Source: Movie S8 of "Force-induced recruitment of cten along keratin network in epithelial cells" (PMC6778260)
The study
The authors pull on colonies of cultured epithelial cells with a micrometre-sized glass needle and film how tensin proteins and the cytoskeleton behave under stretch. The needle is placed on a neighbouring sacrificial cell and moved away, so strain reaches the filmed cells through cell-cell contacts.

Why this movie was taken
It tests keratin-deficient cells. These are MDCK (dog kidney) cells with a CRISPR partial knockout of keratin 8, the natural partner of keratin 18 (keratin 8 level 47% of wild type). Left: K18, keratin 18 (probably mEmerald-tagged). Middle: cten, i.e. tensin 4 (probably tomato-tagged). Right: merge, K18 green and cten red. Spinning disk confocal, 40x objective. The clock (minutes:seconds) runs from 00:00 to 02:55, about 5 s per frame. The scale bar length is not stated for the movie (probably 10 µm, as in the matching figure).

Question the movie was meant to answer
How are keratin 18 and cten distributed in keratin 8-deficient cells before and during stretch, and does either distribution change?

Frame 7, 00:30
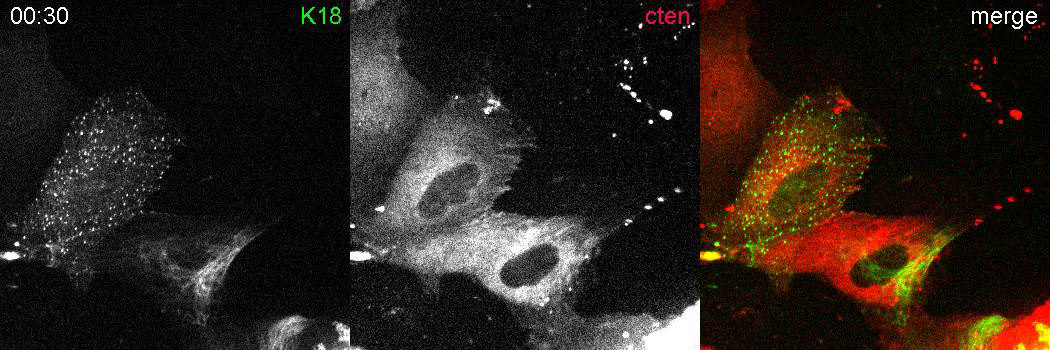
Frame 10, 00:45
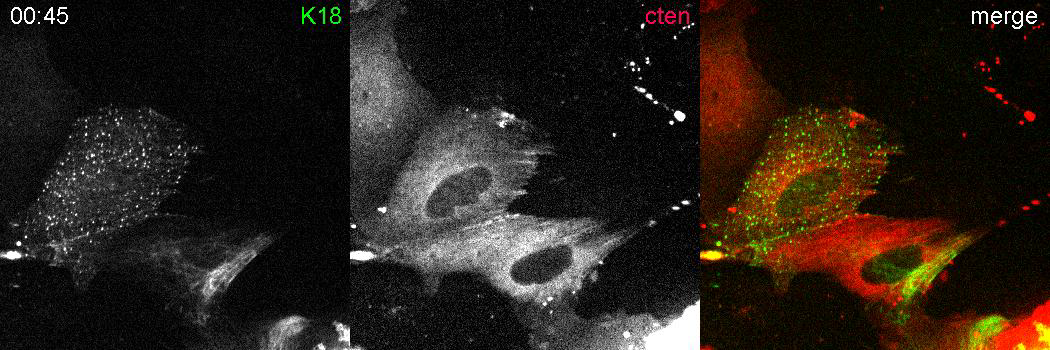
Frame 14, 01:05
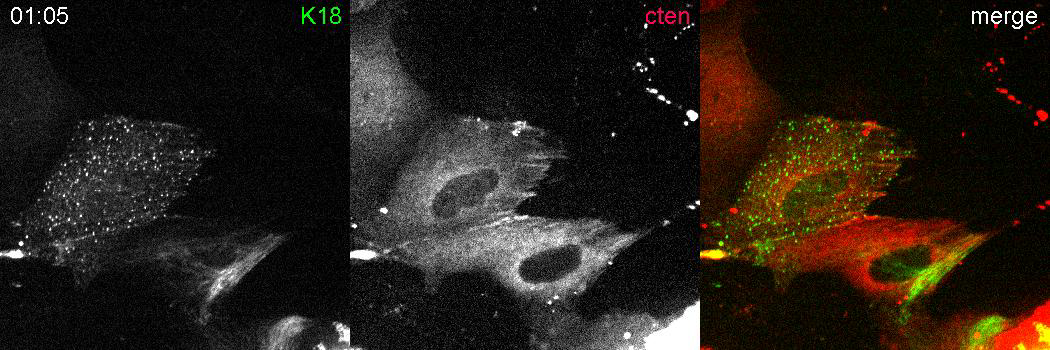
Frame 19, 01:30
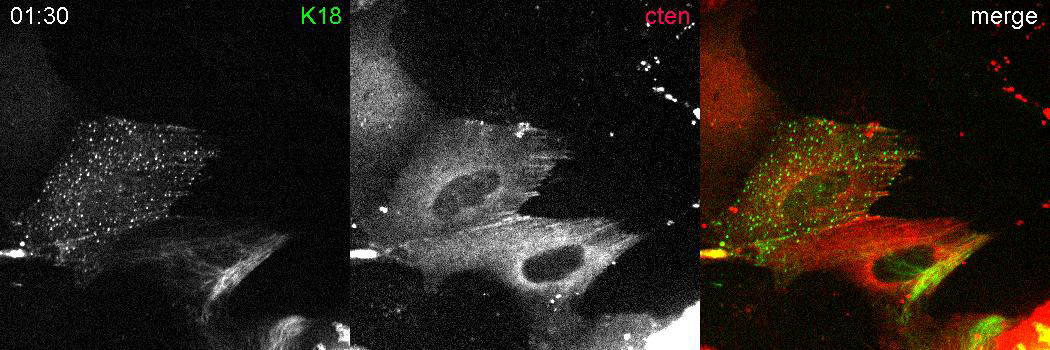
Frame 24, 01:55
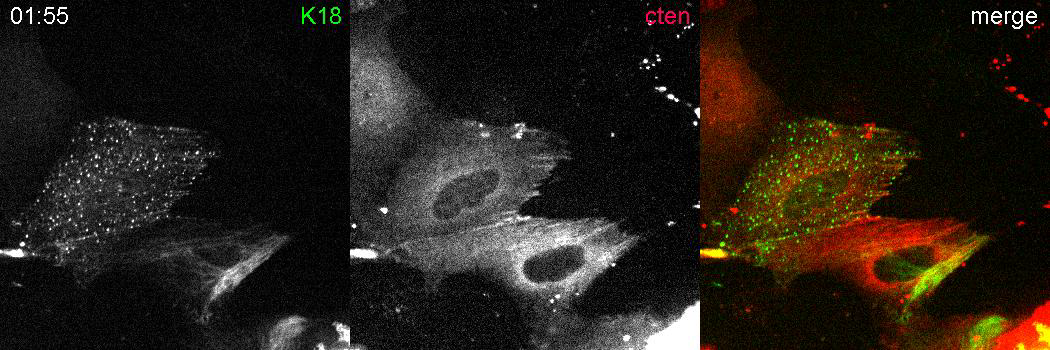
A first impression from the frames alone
Cten lines and the thickest tensed keratin bundle take different routes within one stretched cell. Frames: once stretch is strong, the lower cell's heaviest K18 bundle tightens along its outer margin into the pulled corner. The clearest cten lines run instead through the body nearer the contact with the upper cell, where K18 is faint and fine. Knowledge: cten lacks an actin-binding domain and is reported on tension-bearing keratin, so the straightest thick bundle might be expected to carry the most cten. Inference: cten may read load per filament, or a keratin or actin subpopulation, and not keratin mass. A thick bundle could share load so that each filament stays below threshold, or low K8 may leave K18 bundles that align but bind cten poorly. Limited cten access or a different focal plane are simpler alternatives.

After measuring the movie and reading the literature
Thick stretched keratin bundle carries cten near its tip
In the one stretched keratin 8-deficient cell that could be measured, cten does not avoid the thickest keratin bundle: late in the stretch it forms lines on the bundle's pulled end, somewhat weaker or similar to those on finer fibres, while the rear of the bundle shows little.

When the neighbour is pulled, the lower keratin 8-deficient cell is drawn into a corner and its K18 mesh tightens into one thick bundle along the outer margin. The first reader saw the clearest cten lines nearer the contact and suggested that cten passes over the thick bundle. This is one cell, and load, depth, actin and endogenous keratin 8 cannot be measured in it.

A strict ridge test, which demands that cten exceed the brighter flank, partly bears the reader out. The three upper-line segments are above the 99th percentile of a cytoplasm-only control in all four late windows. On the thick bundle only the tip segment, 1 of 5, passes in frames 20-23. From frame 24 to the end 2 of 5 pass, both at the pulled end. The rear three show no clear ridge until a weak one in frames 33-36. The upper lines are on the whole stronger in frames 28-32 and similar in frames 33-36. The separation is therefore real early and at the rear, but not at the pulled end later. The finding said that a comparable cten peak on the thick bundle would refute it; that is met only there, and the cten and K18 ridges lie up to 3 px apart. The contact-edge streaks never pass the 99th percentile.

The wild-type K18/cten movie, S7, shows no avoidance: at 5 of 5 distances from the tip the fibre with most K18 also has most cten, with correlations of 0.86-0.95. Its cten/K18 rises from about 0.3-0.4 at the rear to about 2 at the tip, clipped between. So in one wild-type cell a thick bundle can be cten-rich and a rear-to-tip gradient exists without keratin 8 loss. Whether keratin 8 loss changes that gradient cannot be told from one cell of each kind.

Cten per K18 remains 3-4 fold higher on the upper lines than at the bundle's tip. Free cten, unknown display scaling and a possible small bleed into the faint K18 lines weaken this number. K18-to-cten bleed and channel shift do not explain the result.

The paper already reports that both small and large K18 fibres colocalise with cten, and that recruitment is reduced but not abolished in keratin 8-deficient cells. Its figure of apparently these cells shows cten only. Searches found no paper giving cten per keratin along one bundle.

I infer that cten marks keratin along the load path on thick and fine fibres, later and weaker at the bundle's rear. Load per filament is possible but untested; the finding is mostly ordinary.

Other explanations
1. Load per filament: a thick bundle shares load and stays below threshold. For: lower cten/K18 and later ridges on the bundle. Against: clear ridges at its tip end; in S7 the thickest bundle has the most cten at 5 of 5 distances. No strain data. About 12%.
2. Focus or cytoplasm: the rear lies in a thin margin with little cten, or another plane. For: before stretch this margin had high K18 (131) without raised cten (172 against 184 in the body). One plane, untested. About 40% as a contributor.
3. Low K8 leaves K18 unevenly paired, or tagged K18 under-reports keratin on upper lines. Neither shown nor excluded. About 20% as a contributor.
4. Actin at the edges: the paper notes large peripheral actin bundles colocalise with cten. Possible for the contact-edge streaks (about 30%); less so for upper lines, which lie over faint K18 ridges. Those K18 ridges are only 6-14 units and a small cten-to-K18 bleed is not fully excluded.
5. K18-to-cten bleed-through or channel shift: rejected by measurement.

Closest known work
PMC6778260 (opened; source and nearest): force-induced cten on large and small K18 fibres, reduced in keratin 8-deficient cells. Left as new: only the uneven cten/K18 along one bundle (rear low, tip higher), in one cell here and one in S7. PMC13558057 (opened at the words cten, tensin, bundle): thick keratin bundles in stretched epithelia; the passages returned do not mention cten. PMC11118565 and PMC3711034 (not opened, abstracts only): force-dependent recruitment of zyxin and paxillin to damaged actin stress fibres; actin rather than keratin. PMC9131083 and PMC10273143 (not opened): keratin networks and filament mechanics, no cten in the abstract openings. Searches in checks gave no direct follow-up.

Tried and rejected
Single-frame profiles were too noisy; frames 13-19 averaged to a blur. First profiles used a narrow search window or the lower flank; the 'excess' values of a check were replaced by the stricter ridge test of a check because flanks could fall in the nucleus. The a check control crossed structure and was replaced by a cytoplasm-only control. K18-to-cten bleed-through, channel shift and repeated frames were tested and rejected. S4 and S5 show cten and actin or zyxin lines partly apart, but without K18 they do not decide this case.

